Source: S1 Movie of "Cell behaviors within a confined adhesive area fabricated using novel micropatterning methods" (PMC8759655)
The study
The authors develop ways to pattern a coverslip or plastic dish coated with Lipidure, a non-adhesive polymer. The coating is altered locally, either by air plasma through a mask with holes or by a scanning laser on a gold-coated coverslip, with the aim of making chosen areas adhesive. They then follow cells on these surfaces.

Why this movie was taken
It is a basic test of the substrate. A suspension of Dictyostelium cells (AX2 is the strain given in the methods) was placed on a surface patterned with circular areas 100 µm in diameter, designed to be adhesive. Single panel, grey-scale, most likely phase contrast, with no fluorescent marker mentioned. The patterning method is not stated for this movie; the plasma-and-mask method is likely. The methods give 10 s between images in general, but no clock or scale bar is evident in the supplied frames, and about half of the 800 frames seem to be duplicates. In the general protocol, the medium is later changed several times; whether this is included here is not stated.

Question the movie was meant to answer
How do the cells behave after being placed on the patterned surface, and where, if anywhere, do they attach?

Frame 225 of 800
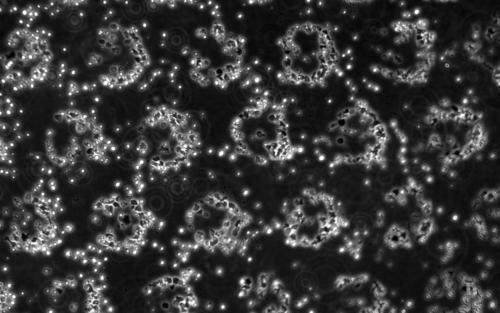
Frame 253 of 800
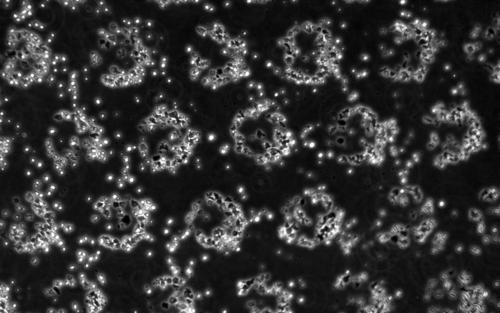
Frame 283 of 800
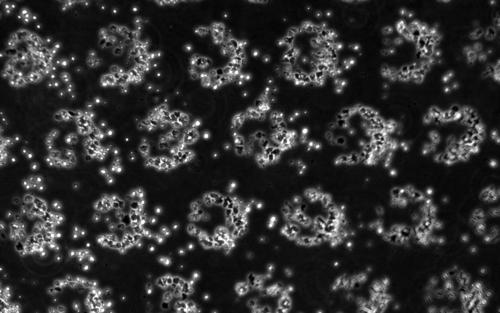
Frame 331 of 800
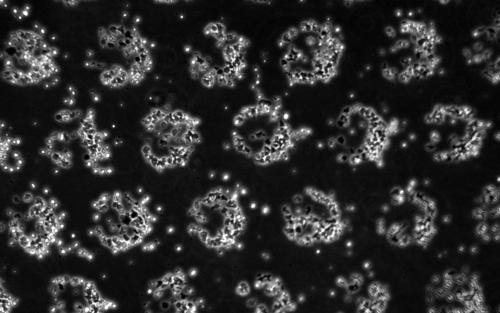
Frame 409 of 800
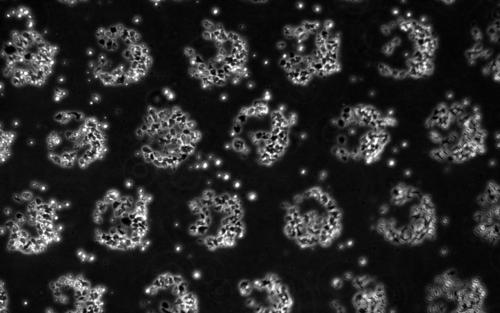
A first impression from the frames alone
Island openings share a leftward polarity that outlasts most of the cell influx. Frames: many islands are C-shaped, dense on the right and open on the left. Several, such as the third and fifth of the upper row and the central ring, are still open on the left near 409-479, when few loose cells remain. Capture of drifting cells explains how this starts, but attached cells that crawl freely should have evened it out sooner. Inference: attached cells may also be biased upstream by flow sensing, a field-wide chemical gradient, or continual pushing of the sheet; slow crawling or strong cohesion could equally preserve an old asymmetry.

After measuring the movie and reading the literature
Drifting cells fill islands from one side
On sticky circles, amoebae shared an emptier left side for roughly half an hour; loose cells were drifting in from the right, and ordinary unbiased crawling is enough to explain how long the imbalance lasted.

What could not be tested comes first: there is one movie, no flow reversal after attachment, and no usable fixed landmark for stage drift. Cause is therefore inferred.

The observation holds. In 13 whole islands the right half is better covered than the left: by 0.12 at frames 150-199, 0.11 at 350-399 and 0.08 at 450-499, with 13 of 13 positive in each, falling to 0.01 and 7 of 13 by 750-799. It survives changes of radius, threshold and centre. By frame 351 about 88% of the arriving-cell flux has passed, so the asymmetry outlasts most, but not all, of the influx.

Loose cells drift left across the field, 95-100% of track segments in each bin of frames 21-321, weakening later. In 9 to 13 of 13 islands, depending on the window, the dense side lies within 45 degrees of upstream. Near frame 100 the drift swings from left-down to left-up. The dense side turned the corresponding way in 12, 10 and 11 of 13 islands in three comparisons, p=0.027-0.040 for the vertical shift. The match is imperfect: polarity is noisy before frame 61, lags the turn, and stops about 20 degrees short of upstream.

Should free crawling have erased this sooner? A simulation using measured influx, the paper's 3.9 µm/min and no bias says no. It leaves 0.154, 0.096 and 0.077 at frames 311, 411 and 511, or 0.086, 0.063 and 0.041 if more cells settle from above; the movie gives 0.097, 0.089 and 0.064. At 711 the simulations keep 0.03-0.04 and the movie 0.01, so nothing extra is needed to hold cells on the right. Parameters were assumed, so this shows sufficiency only.

A steady upstream bias of 0.25 or 0.5 µm/min would leave 0.087 or 0.174 at frame 711, far above the 0.009 seen. One that fades with the flow is not excluded. Attached cells move net left in 12 of 13 islands at 351-479, but simulations with upstream bias do so too, so this is not evidence against it. Published upstream crawling used 0.6-1.2 Pa; stress here is of order 3e-5 Pa (inference), and another study saw downstream movement at 4 Pa.

The paper does not report the asymmetry and calls the loose cells Brownian. Flow-driven uneven seeding is known at well scale; one-sided filling of small islands was not found in print, but is an ordinary consequence. The practical lesson, for these 13 islands, is that early patterns carried a drift imprint for roughly half an hour.

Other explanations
1. Upstream crawling by flow sensing (about 4%). FOR: vegetative Dictyostelium crawls upstream at 6-12 dyn/cm2. AGAINST: a steady bias of 0.25 µm/min or more keeps too much late asymmetry; surface stress here is of order 3e-5 Pa (inference: 0.16 µm/s about 5 µm above glass), roughly 10,000-fold below 0.6 Pa; another study finds downstream movement at 4 Pa. A weak bias that fades is not excluded.
2. Field-wide chemical gradient (about 3%). FOR: would give a shared direction. AGAINST: a fixed gradient would not turn, while polarity turned clockwise in 10-12 of 13 islands, and the asymmetry is lost by frame 799. No gradient was or can be measured.
3. Pushing by arriving cells (about 10% as a contributor). It would drive the sheet left and close the gap; untested separately.
4. Cohesion or slow crawling (about 10% as a contributor). FOR: simulated 0.5-2.1 µm/min preserves asymmetry. AGAINST: most such runs keep 0.10-0.20 to the end, the movie 0.01.
5. Uneven adhesiveness of circles (about 4%). FOR: could explain polarity stopping about 20 deg short of upstream. AGAINST: islands end 99% covered and polarity rotates.
6. Focus, threshold or wrong centres (under 2%). AGAINST: a check. Stage drift matters for the small velocities only.

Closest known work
Nearest opened: PMC6237340 (in part): uneven seeding of cultures by bulk suspension flow, convection and vessel movement. Same: flow before attachment sets where cells lie. Differs: whole-well scale, mammalian cells, no adhesive islands or time course. What is left as new is only the one-sided filling of 100 µm islands and its decay.
PMC8759655 (source, opened): crawling speed and boundary following, not sidedness.
PMC8415421 (in part): upstream migration at 6-12 dyn/cm2; far greater stress.
PMC3919814 (in part): downstream movement at 4 Pa; about 2.5 µm/min without flow.
PMC7377449 (in part): Dictyostelium on PEG-gel/glass stripes; the passages read do not report sided filling.
PMC11592243 (not opened, abstract only): shear-dependent adhesion and motion.
Five searches of titles and abstracts found no paper on upstream-edge filling of adhesive islands.

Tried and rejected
Withdrawn: my claim that leftward motion of attached cells by itself rules out upstream bias (a check shows it does not). Stage-drift check on debris: a check looked partly usable, but a wider search gave correlations of only 0.19-0.69, often at the search limit, and optical flow there was noisy, -0.029 to +0.013 px/file frame, as large as the island signal; treated as failed. Mixed early velocity: at 201-251, 5/13 islands moved right. Pair-displacement histograms peaked at zero from static cells and were replaced by linked tracks. Islands that reopen, such as row 1 column 5 near frame 550, are compatible with fluctuation on the thinly covered side; not tested separately. One script failed on syntax, rerun in a check.

